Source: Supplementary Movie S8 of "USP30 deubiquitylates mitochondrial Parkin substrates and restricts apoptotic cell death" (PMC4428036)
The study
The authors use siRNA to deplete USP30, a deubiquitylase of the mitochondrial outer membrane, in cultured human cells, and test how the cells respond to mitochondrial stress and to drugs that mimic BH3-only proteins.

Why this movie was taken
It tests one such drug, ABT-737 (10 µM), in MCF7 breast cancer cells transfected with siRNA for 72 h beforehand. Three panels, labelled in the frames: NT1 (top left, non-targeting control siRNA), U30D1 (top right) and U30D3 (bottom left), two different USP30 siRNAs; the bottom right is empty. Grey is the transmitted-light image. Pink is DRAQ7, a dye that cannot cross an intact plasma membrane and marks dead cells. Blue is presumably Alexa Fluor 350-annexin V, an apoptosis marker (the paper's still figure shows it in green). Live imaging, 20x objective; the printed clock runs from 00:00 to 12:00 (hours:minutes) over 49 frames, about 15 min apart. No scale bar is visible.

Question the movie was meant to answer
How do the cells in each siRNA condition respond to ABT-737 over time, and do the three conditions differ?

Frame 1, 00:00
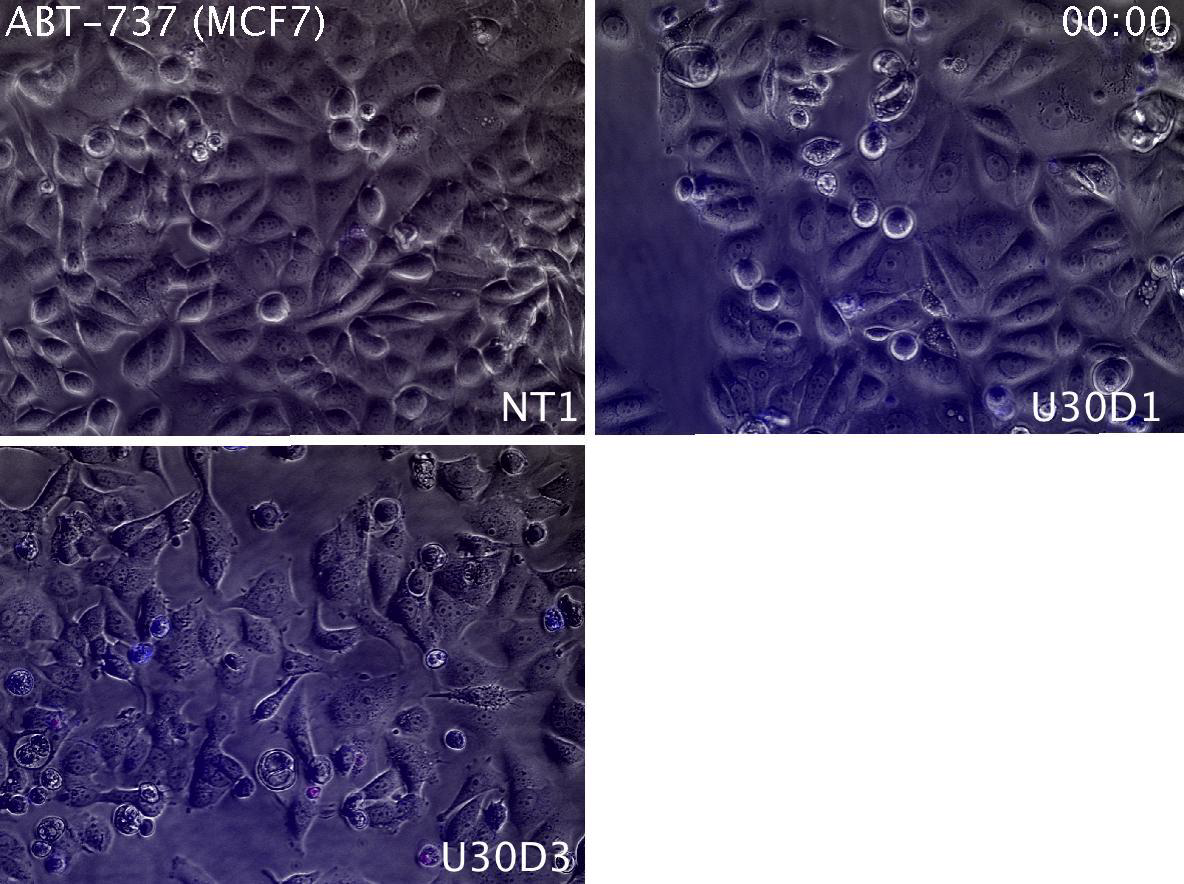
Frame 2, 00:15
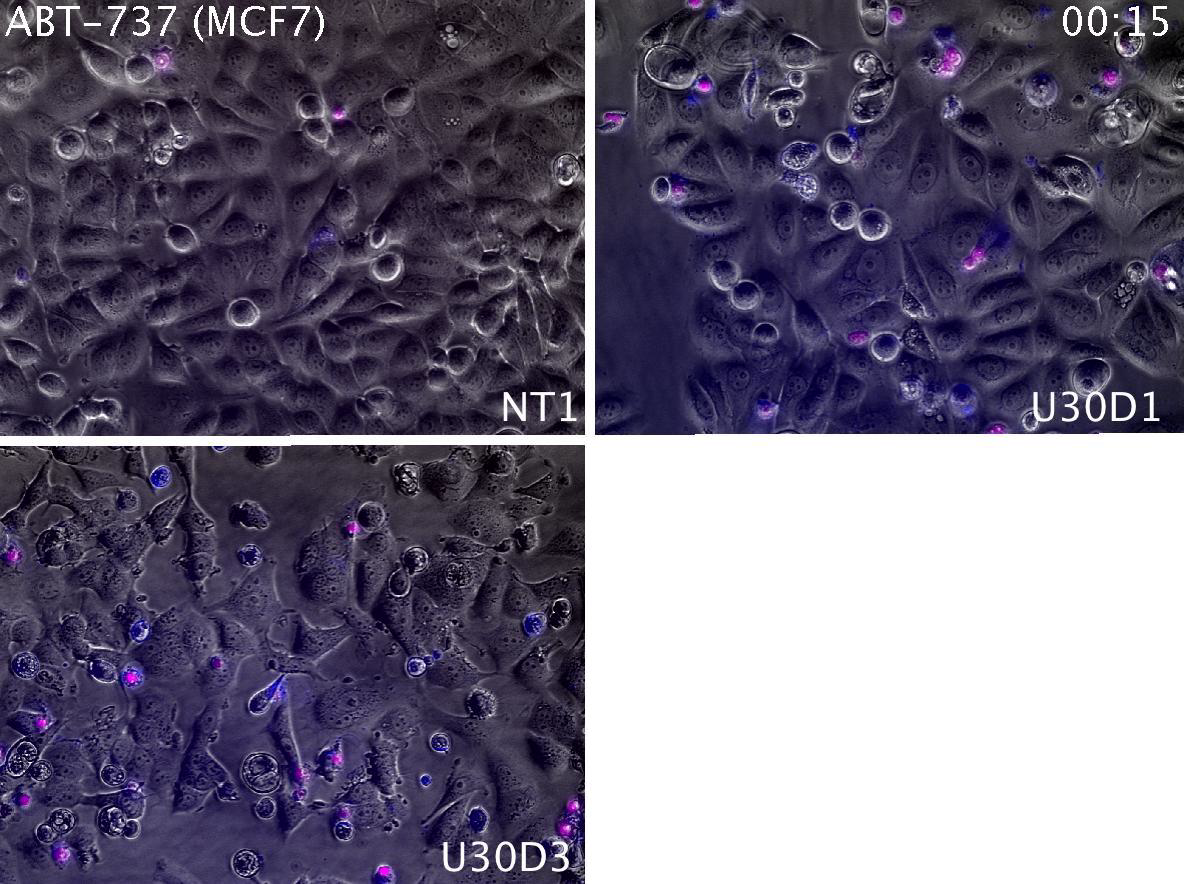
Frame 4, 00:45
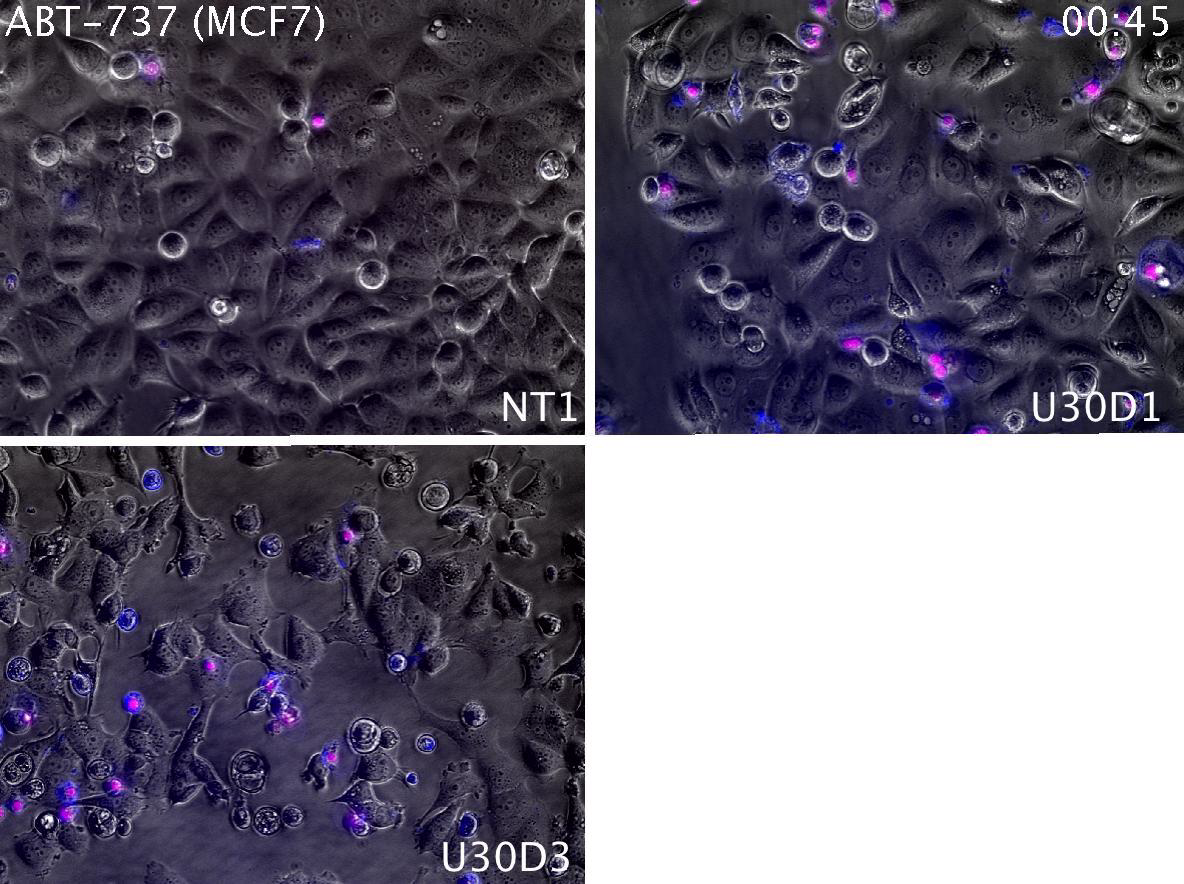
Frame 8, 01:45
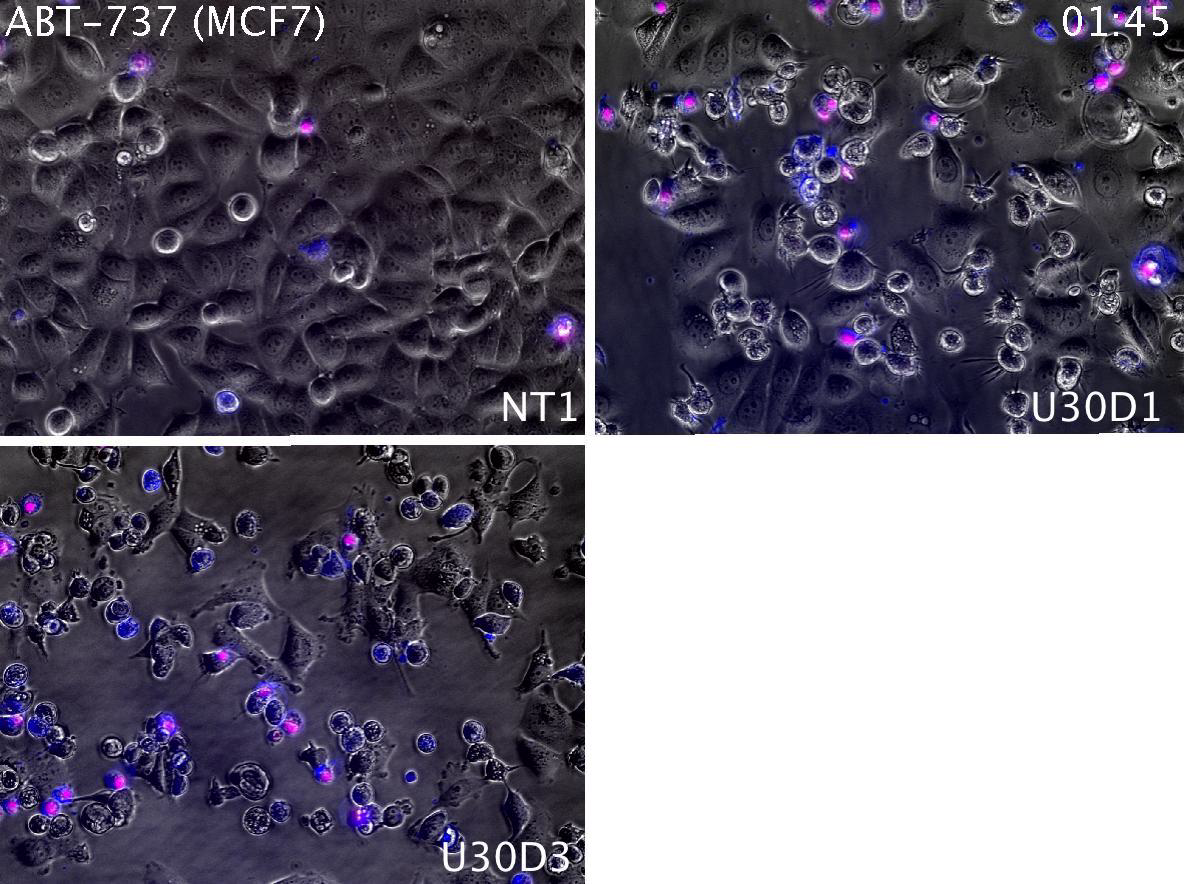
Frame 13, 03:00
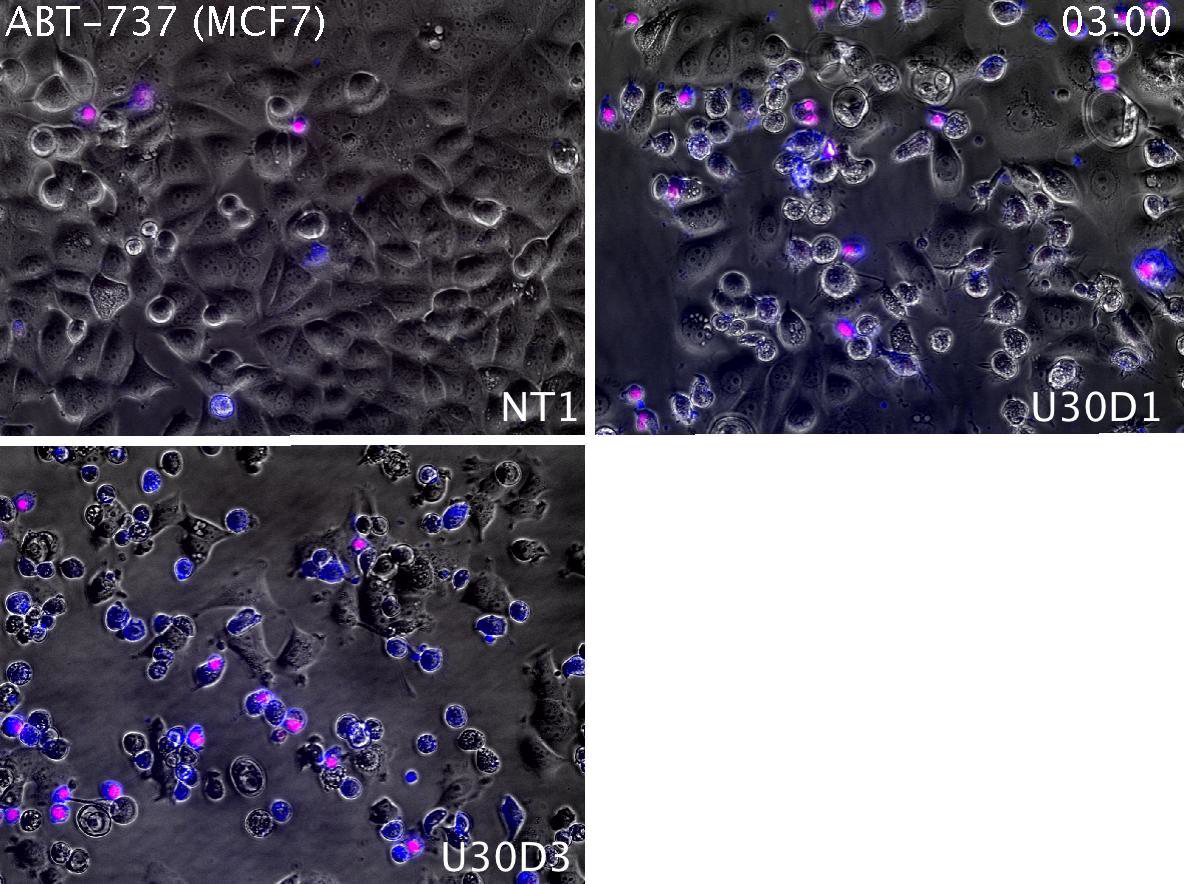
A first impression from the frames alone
A cell-in-cell-like or vacuolated structure keeps both dyes out for 12 h while most of its neighbours die. Seen: a large cell with concentric outlines is present at 00:00 and stays in place to 12:00 with no clear annexin V or DRAQ7, while nearly all adjacent cells contract and label. Its contents change: a full inner disc early, irregular inner shapes around 03:45-05:45, then from about 08:30 a smaller inner body with a bright core inside a clear ring. Known: MCF7 cells can form entotic cell-in-cell structures. Inference: the outer cell may be an ABT-737-resistant host slowly shrinking or digesting an inner cell, or the inner cell may be hidden from the dyes. Resistance linked to feeding on a neighbour would be unexpected here. A simple vacuolated cell, or an early death that never labelled, also fits.

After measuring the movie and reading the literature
One ring-in-ring cancer cell stays dye-free
In a culture where a drug kills many breast cancer cells, one large round cell with a cell-like body inside it stays free of both death dyes for 12 hours, but many ordinary cells in the same view do so too, and survival of cell-in-cell structures is already published.

What could not be tested comes first: no membrane, nuclear or mitochondrial marker exists in this movie, and no honest survival rate of hosts against single cells can be made. Cell-in-cell identity, viability and resistance through feeding therefore remain untested.

What is seen is one object. In one panel, a large round cell with rings inside rings is present in 49 of 49 frames. Its early slide is mostly stage drift. Its annexin and DRAQ7 indices stay below ten and two grey levels, while a dying cell about 45 px away reaches 97 and 74. Around it about 19 neighbours are labelled at the end and about 4 are not, counted by eye.

Its contents begin as two halves divided by a straight septum and end as a smaller bright-cored body or pair of bodies. Consecutive images agree poorly (0.58), whereas labelled dead cells agree at 0.97. This shows change, not life: another floater scores 0.57, and spread, apparently living cells score 0.82-0.87, so a tumbling body is not excluded. I judge an MCF7 host with engulfed cells most likely, about 55%. A vacuolated single cell is the main rival, as an obvious one in U30D1 also never labels. Overlap is a real trap: another ring-in-ring object separates into two cells within 15-30 minutes, and one then takes up annexin.

The interesting claim was resistance linked to feeding on a neighbour. The movie gives no support for the link. The structure predates the first frame. The spindle cell beside it also stays clear, and 24 of 50 segmented regions in the panel are unlabelled at 12 h in a rough tally. The paper plots about half of these cells as DRAQ7-positive at 6 h, so a dye-free cell is expected. Among hand-picked ring-like or vacuolated objects with a visible end, five are unlabelled and two end labelled, too few and too uncertain for a rate.

The source paper does not mention the structure; Figure 5C shows the field only at 2 h. The nearest paper opened describes entosis in MCF7 monolayers with degradation over hours, and survival of cell-in-cell or engulfing cells under other drugs is published. What is left as new is one unproven example under ABT-737 and USP30 siRNA. I found no match in a limited search. Interest is low.

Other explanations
1. Single live cell with large vacuoles, about 25%. For: cell K in U30D1 has giant changing vacuoles, never labels and ends as one large clear vacuole; flat cell c in U30D3 carries refractile vacuoles. Against: the inner bodies here look textured and cored.
2. Stuck or overlapping cells, about 10%. For: a ring-in-ring floater near (360,735) at frame 4 separates into two cells by frames 5-6, and one takes up annexin by about frame 8. Against: our object keeps one smooth outline for 49 frames.
3. Unlabelled dead body, about 10%. For: static unlabelled granular rounded cells exist (0.91, 0.92), and a loosely attached body tumbling out of the plane would also change its image; floater B scores as low as our object (0.57 and 0.58). Against: repeated outline changes.
4. Inner cell hidden from the dyes: compatible with the main reading; says nothing about the host, whose surface is exposed.
5. Imaging artefact: drift explains only the early displacement; a nearby cell labels strongly in the same frames.

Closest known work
Nearest: PMC5624876 (opened, passages): time-lapse entosis in MCF7 monolayers, 1.5-2% of cells, inner cell degraded in 9 of 13 and released in 4 of 13. Same line and similar structure; no ABT-737, USP30 loss or death dyes in the passages read. What is left as new: one such object, unproven, staying unlabelled under ABT-737 with USP30 siRNA.
PMC9632905 (opened, passages): senescent MCF7 cells after doxorubicin engulf and digest neighbours, and cites a survival advantage of engulfment; 'unrelated to entosis'.
PMC9489212 (opened, passages): cell-in-cell tumour structures outlive single cells under T cells, free radicals and chemotherapies; the inner cell is the protected one.
PMC10544585 (opened, passages): review of cell-in-cell and drug resistance, includes MCF7 with taxanes.
PMC9402552 (opened, passages): MCF7 entosis in glucose loss.
PMC10669708 (not opened, abstract opening only): senescent engulfing cells keep a vacuole after clearing prey.
The search for ABT-737 with entosis gave no such paper.

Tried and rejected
Shrinkage by area tracking: noisy, no clear trend. Survival of ring-like cells: fixed windows lost many floaters; the remaining 5 unlabelled and 2 labelled are hand-picked, so no rate is claimed. Image correlation as proof of life: rejected, because B matches the object and apparently live spread cells score high. Automatic live/dead count: clumps merged, only indicative. Ring-in-ring object near (360,735): proved to be two cells overlapping. Control comparison with NT1: too little death there to show special survival.

